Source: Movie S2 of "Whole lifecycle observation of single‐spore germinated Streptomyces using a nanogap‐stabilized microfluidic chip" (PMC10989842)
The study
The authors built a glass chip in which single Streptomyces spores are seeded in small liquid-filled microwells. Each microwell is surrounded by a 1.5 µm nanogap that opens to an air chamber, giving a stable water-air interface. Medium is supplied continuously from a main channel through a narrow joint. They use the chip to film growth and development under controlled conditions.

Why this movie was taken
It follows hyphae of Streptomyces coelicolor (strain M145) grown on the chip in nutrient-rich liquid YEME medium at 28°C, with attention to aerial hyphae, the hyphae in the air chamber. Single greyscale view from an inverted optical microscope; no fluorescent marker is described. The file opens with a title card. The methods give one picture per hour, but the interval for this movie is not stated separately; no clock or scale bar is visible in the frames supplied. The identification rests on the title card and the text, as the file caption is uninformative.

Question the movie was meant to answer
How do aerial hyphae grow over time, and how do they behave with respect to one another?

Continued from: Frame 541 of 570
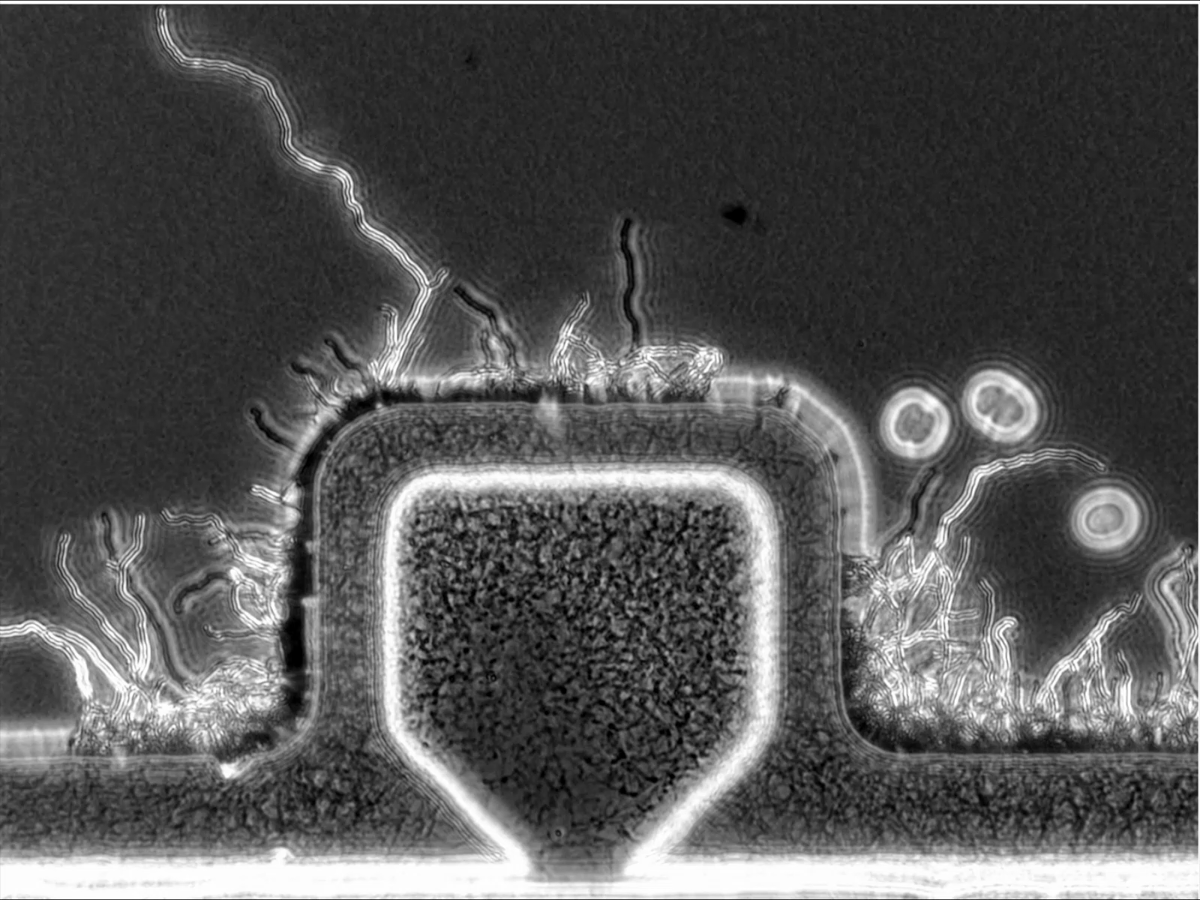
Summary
The vegetative mycelium of *S. coelicolor* fills the fed microwell and nanogap and sends branches into air, where they depend on it for supply. After the title card the movie is 16 pictures, each held 30 frames; a companion movie with a clock holds hourly pictures equally long, so 91-541 is probably about 15 h. A 50 µm bar on the first picture sets the lengths. Aerial hyphae already exist at frame 91, so their emergence was not filmed. Free tips advance while older shafts keep their bends, as expected for apical wall growth. Six tracked tips average about 4-5 µm per picture to 211, about 2 µm from 211 to 481 and about 1 µm at the end, while some others stay fast. The longest hypha (about 170 µm) gains roughly 25 µm, nearly stopping around 241-361 and resuming by 391. The oblique hypha gains roughly 45 µm from 121 to 541. Hyphae meet from 151 onward. The corner tufts become much denser, probably through new branches. Spore chains are never resolved.

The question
The movie answers partly. It shows clearly that aerial hyphae extend at their tips, fast at first and then at slower, individual rates. When they meet, outcomes differ. Some tips end on a neighbour's side: farther along the right edge one hypha stops on a second by 151, and that one on a third by 241, while the third keeps growing to 541. One new branch meets a stationary tip end to end (391) and closes a lasting loop. Some arriving tips probably turn and follow a neighbour's shaft, as on the oblique hypha from 151 and at the left inner corner from 451. Others cross, one clearly at another depth (451-481). Durable attachment is therefore well supported. Anastomosis, the authors' interpretation, is not demonstrated: adhesion of coats or physical blocking would look the same, and neither wall opening nor shared cytoplasm is visible. Nor is there evidence that tips seek one another.

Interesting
1. Most tracked tips slow together after 211, short and long alike, yet some later tips keep growing at about 3-5 µm per picture, and the longest hypha pauses and restarts. Tip ageing, intermittent supply or the tip's wall-building machinery may be responsible. I am fairly sure of the slowing, unsure of the cause. Film fluorescent DivIVA and a fluorescent D-amino acid, while varying medium flow and humidity.

2. One rounded shoulder stays bare to 541 although mycelium lies beneath it, while the opposite shoulder bears hyphae. Local wetting or surfactant may control emergence, or the mycelium there may simply not have reached the air edge, since a clear strip separates them. One well cannot exclude a chip defect. Compare many wells, alter the glass coating, add SapB, and test chaplin mutants.

3. The lower microwell grows darker and loses texture step by step, first on the left from about 151 and later on the right, while the upper part keeps its texture. Vegetative hyphae may be lysing there, possibly releasing nutrients for aerial growth; that idea is widely accepted but thinly supported [PMC6087738]. A local shift of focus could look similar. Confidence is low. Use live/dead stains with focal stacks, and follow labelled nutrients from the mycelium into aerial tips.

